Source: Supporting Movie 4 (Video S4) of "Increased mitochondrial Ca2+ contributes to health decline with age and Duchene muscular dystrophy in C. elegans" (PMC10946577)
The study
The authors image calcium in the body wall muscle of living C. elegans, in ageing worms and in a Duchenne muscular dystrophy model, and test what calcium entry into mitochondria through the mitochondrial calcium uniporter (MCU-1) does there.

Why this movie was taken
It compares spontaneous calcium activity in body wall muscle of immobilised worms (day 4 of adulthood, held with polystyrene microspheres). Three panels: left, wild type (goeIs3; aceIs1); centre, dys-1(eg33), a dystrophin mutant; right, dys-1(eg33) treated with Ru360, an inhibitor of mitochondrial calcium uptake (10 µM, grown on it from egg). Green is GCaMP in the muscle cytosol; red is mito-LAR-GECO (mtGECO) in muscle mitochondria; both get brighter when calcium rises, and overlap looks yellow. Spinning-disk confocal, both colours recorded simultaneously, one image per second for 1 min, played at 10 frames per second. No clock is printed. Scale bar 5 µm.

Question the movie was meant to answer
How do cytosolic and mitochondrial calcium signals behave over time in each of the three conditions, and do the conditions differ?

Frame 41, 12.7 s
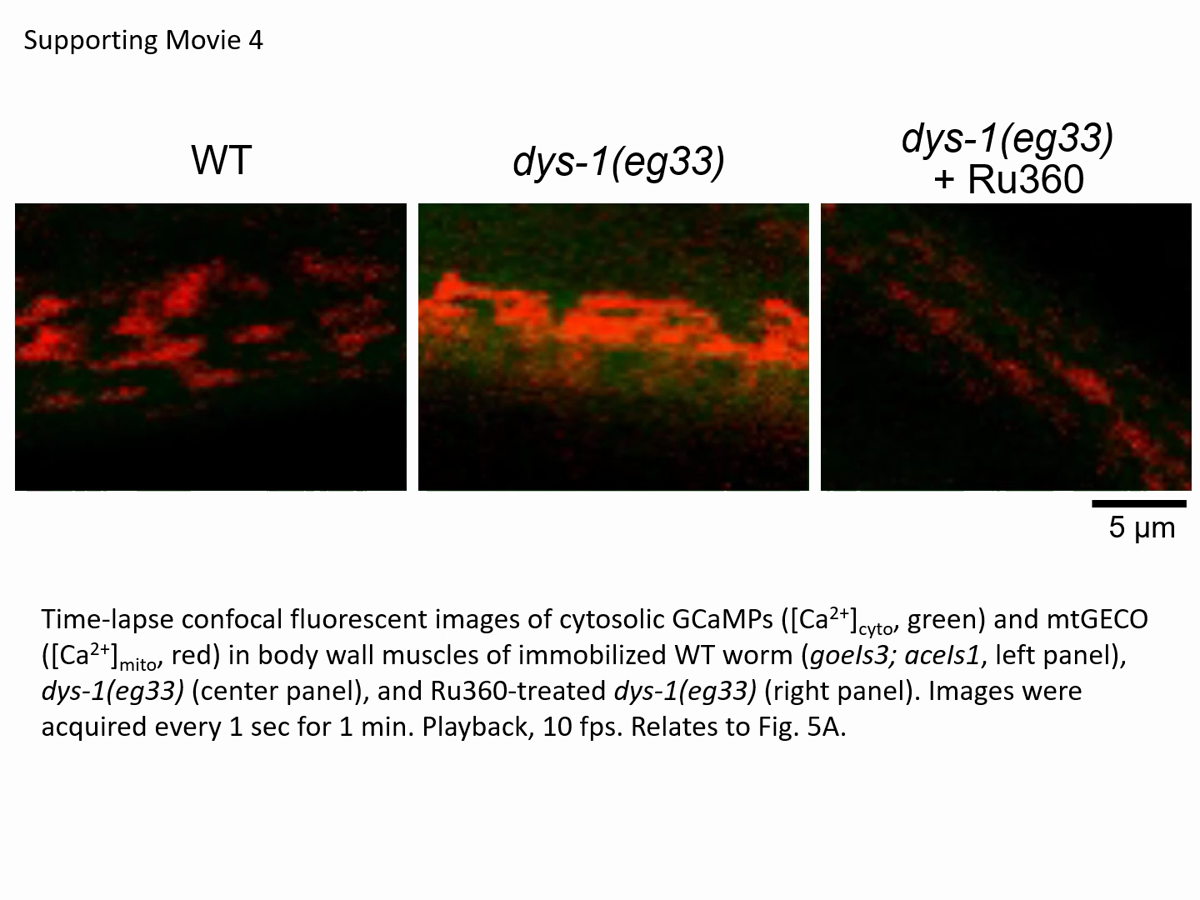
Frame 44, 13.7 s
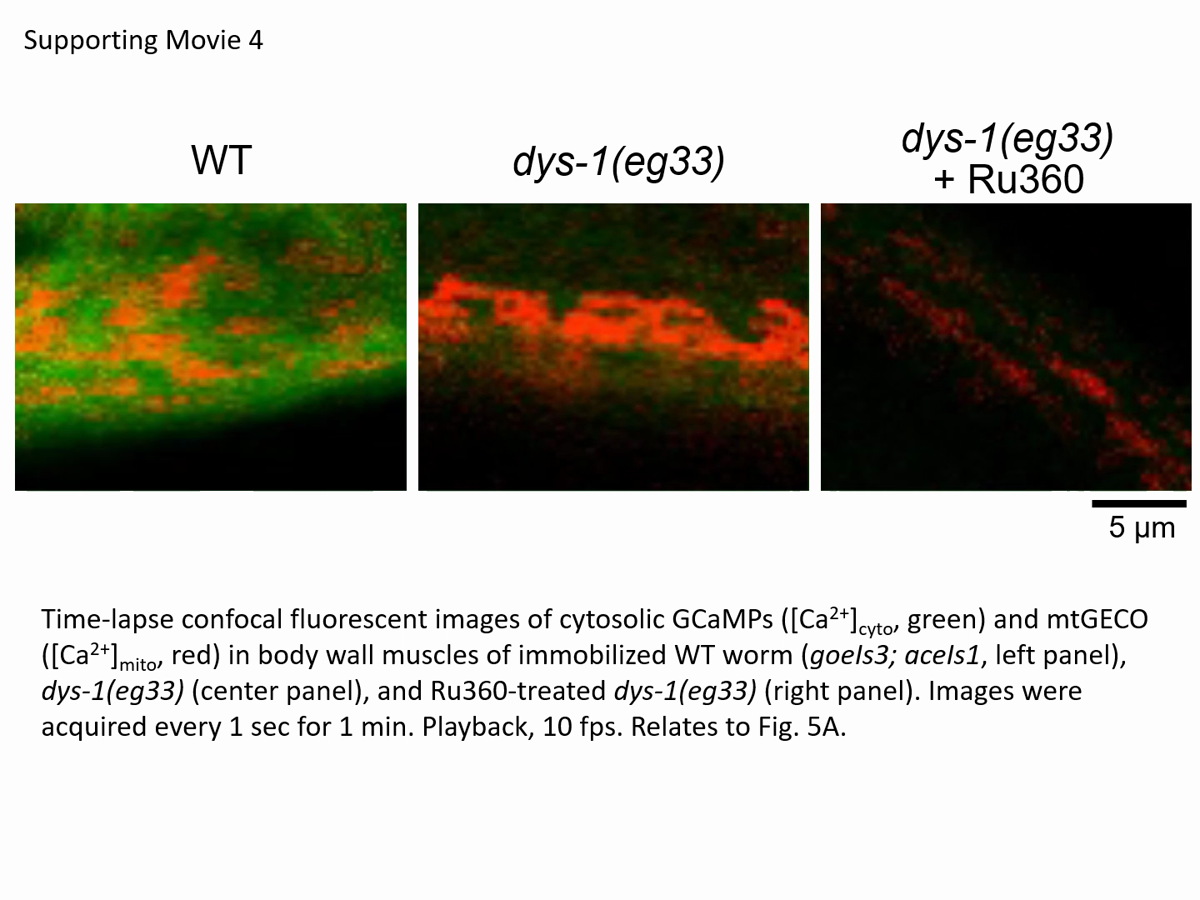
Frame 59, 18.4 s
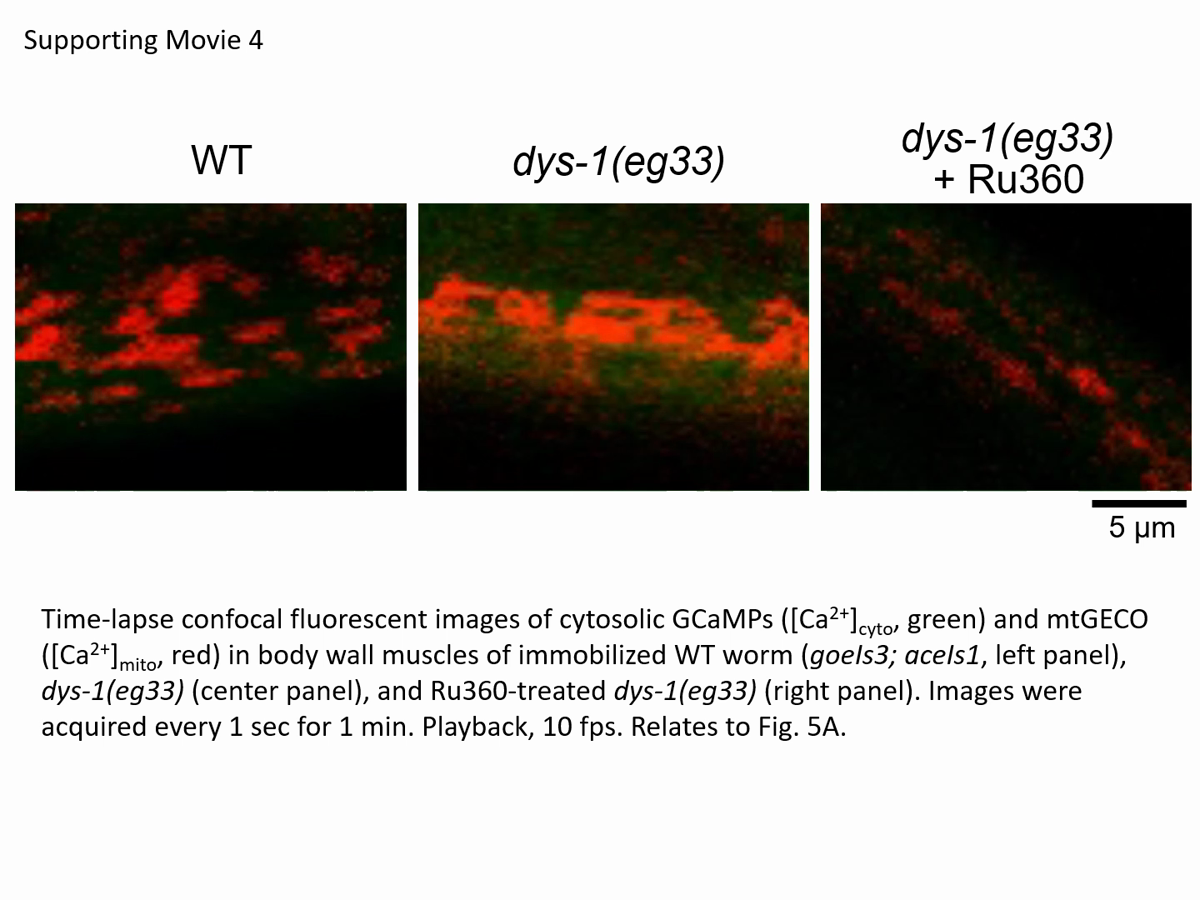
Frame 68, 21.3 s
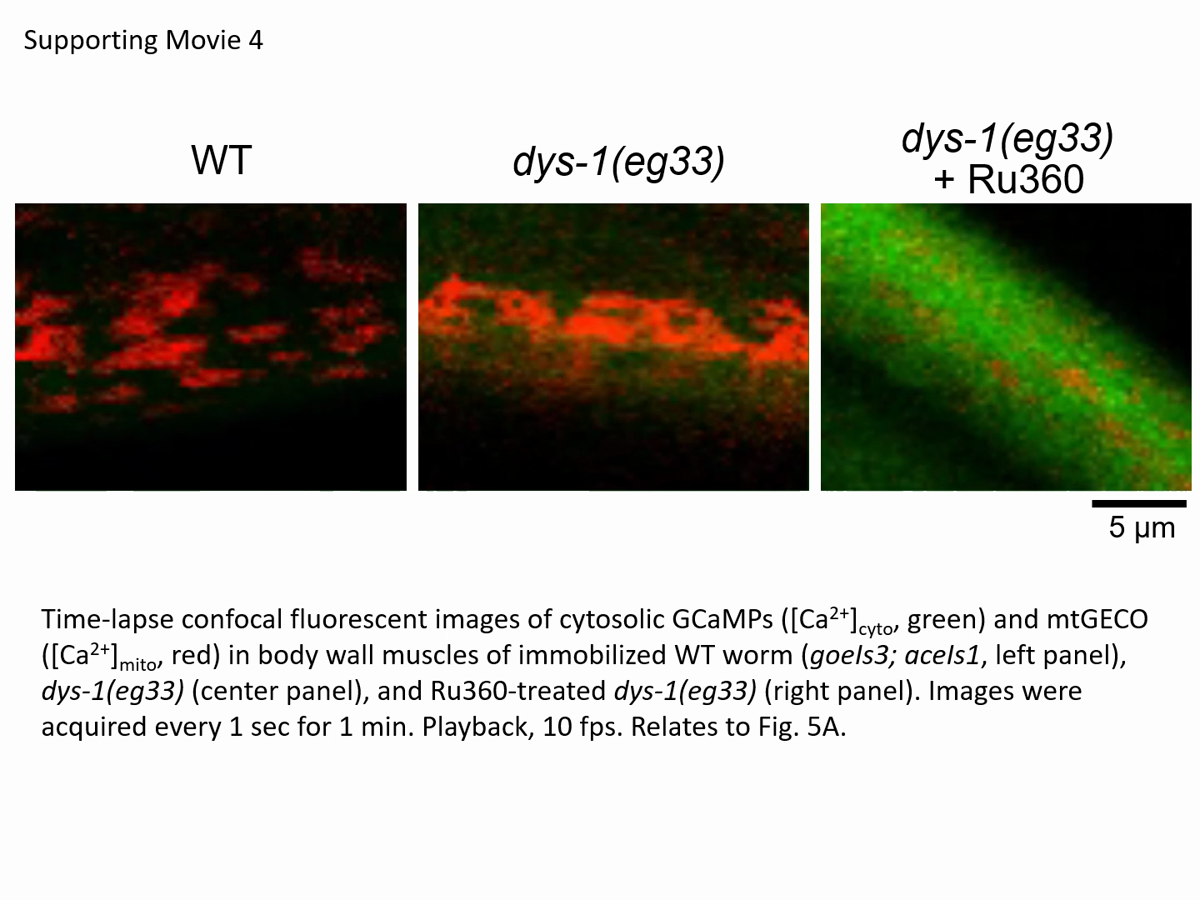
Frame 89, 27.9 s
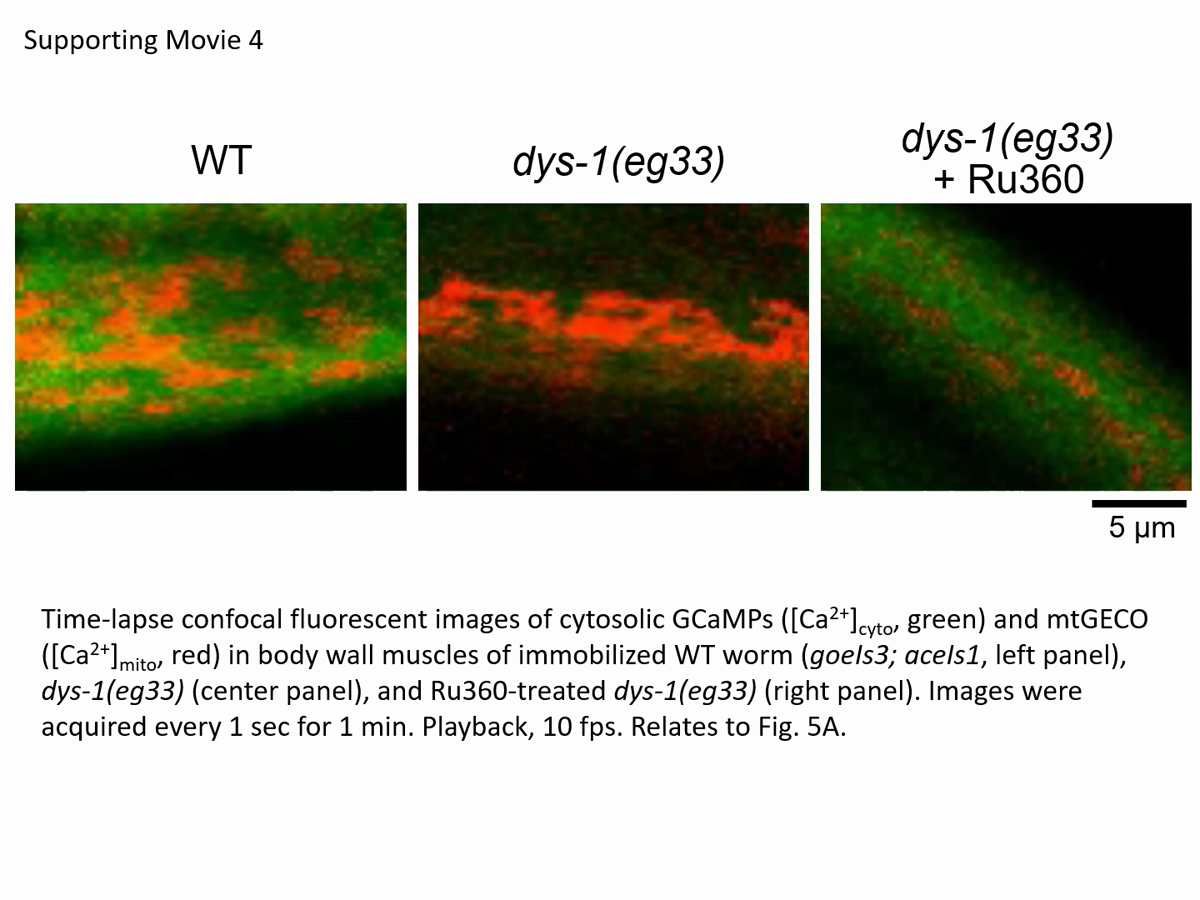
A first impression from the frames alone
Wild-type matrix calcium builds up stepwise across successive transients. Seen: at matched low GCaMP, mtGECO is higher after each of the first three transients and falls only partly before the next; it drifts back before the second event, but is clearly higher before the third and fourth. Cytosol returns fully to rest each time. Inference: MCU-1 uptake is fast and efflux slow relative to the 13–17 s interval, so the matrix integrates recent activity. The cell may therefore carry an activity memory that the cytosol lacks.

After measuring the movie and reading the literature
Muscle mitochondrial signal partly carries over between contractions
In one healthy worm's muscle field the mitochondrial calcium signal ended clearly higher after two of three contractions, but the steps were uneven, a second field very probably filmed at the same time rose much less, and tissue movement could not be ruled out as part of the cause.

The test that would decide this, a calcium-insensitive marker in the same mitochondria, is not in these movies, and only one wild-type worm is available in effect. What follows is about that worm.

Each time the muscle fires, cytosolic calcium jumps and is near rest within about 7 s. The red mitochondrial signal rises with it, then sinks by about 2% per second and is still sinking when the next event arrives. At matched resting green, red before the four events is 25.8, 27.7, 37.9 and 43.3. A clear net step thus follows 2 of 3 fully recorded events. The reader was right about the higher end level and the drift back before event 2, but wrong that event 1 adds a step: the movie opens on the tail of an unseen event, and red after event 1 (30.4) equals red after that one (30.2). The drop after frame 183 is the movie looping.

For calcium: the rise is in 4 of 4 strips and with early and late masks, and it is absent in 2 of 2 panels with MCU-1 deleted or blocked. Bleed-through is avoided by matching green, and bleaching goes the wrong way. Against: contraction moves the field by up to 12.7 px between images, the mitochondrial pattern does not fully return, and the MCU-blocked fields moved far less, so they do not control for refocusing. The steps (+7, +37, +14%) are uneven for nearly equal cytosolic inputs, unlike a simple slow integrator. Peak red did not rise further at event 4.

Movie S2's wild-type panel has the same cytosolic time course (r = 0.998), so it is very probably another field of the same recording. It rises only 22%, against 68% here; half of it is nearly flat, its resting green drifts up, and its rise depends on which mitochondria are chosen. I give some genuine carry-over about 60%, movement as the main cause about 35%, and the whole rise being calcium about 20%. Slow efflux and an activity memory are untested.

The paper plots the effect without comment in the passages I read: Fig. 5A shows the mitochondrial trace staying up between two transients, over a stretch that leaves out event 1, while Fig. 2A shows near-complete return. The text speaks of synchronous fluctuation. Slow matrix decay and build-up over repeated contractions are known in mouse muscle; worm pharynx recovers beat by beat. At most this is a worm example of a known behaviour.

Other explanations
1) Focal-plane or position change at contractions as the main cause, about 35%. For: large movements, incomplete return, uneven steps, second field mask-dependent and half flat, its resting green up. Against: here 4 of 4 strips and both masks rise; resting green up only 6%; high-pass GCaMP pattern at peaks correlates 0.79-0.88 (in the second field it falls to 0.63-0.82); event 3 gain with little pattern change. Cannot be excluded: the mcu-1 and Ru360 panels are not motion controls (maximum step 1.8 and 4.0 px against 12.7 and 15.1 in wild type).

2) GCaMP bleed-through, under 3%: real during transients, avoided by matched resting green.

3) Bleaching or photoactivation, about 5%: red falls between events and in MCU-blocked panels; slow photo-brightening would not step.

4) Matrix pH or redox acting on LAR-GECO, under 10%: untested.

5) Larger hidden cytosolic load at events 2-3 through GCaMP saturation, about 10%; compatible with calcium carry-over. Peaks rose modestly (72.0 / 74.7 / 81.9).

The rivals can act together, so these do not sum to 1.

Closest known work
NEAREST: PMC9297197 (opened), review of skeletal muscle: matrix calcium rises fast and falls slowly, which 'allowed the integration of the signals coming from repeated stimulations'; decay 0.2 per s. Same principle; differs in species and evoked firing.
PMC13115088 (opened): mouse soleus; mitochondrial rhod-2 builds up over repeated tetani to a maximum or plateau, higher when Na-Ca exchange is blocked. Same build-up; 2 s intervals, isolated fibres.
PMC6862566 (opened): zebrafish muscle; slower mitochondrial decay at spontaneous contractions; cites tens of seconds in mouse.
PMC7696937 (opened): C. elegans pharynx; recovers after each beat near 1 Hz, the opposite in another worm muscle.
PMC13510160 (opened): worm body wall muscle; cites the source for mitochondrial calcium following cytosolic; no carry-over in passages found.
PMC5593531, PMC8906805: abstracts only.
LEFT AS NEW: only a possible instance in worm body wall muscle at about 15 s intervals, in one worm, already drawn in Fig. 5A.

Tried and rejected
Panel means including white margin and caption: redone on panel interior. Spots seeded on image 41: biased to late brightness, so whole-panel means and early and late masks were preferred. Levels during transients: rejected for bleed-through. Drop after frame 183 as recovery: rejected, it is a loop. Spatial overlap of the S2 and S4 wild-type crops: none convincing (best 0.83, probably the muscle edge), so same recording rests on the time course. mcu-1 and Ru360 panels as motion controls: rejected, they move less. mcu-1 red falls 97.6 to 69.3, but its green also falls (85 to 49), so it is not a matched-green test; WT+Ru360 is (52.4 to 51.1 at green 13.1 and 12.9; 55.2 to 53.3 at 16.9).

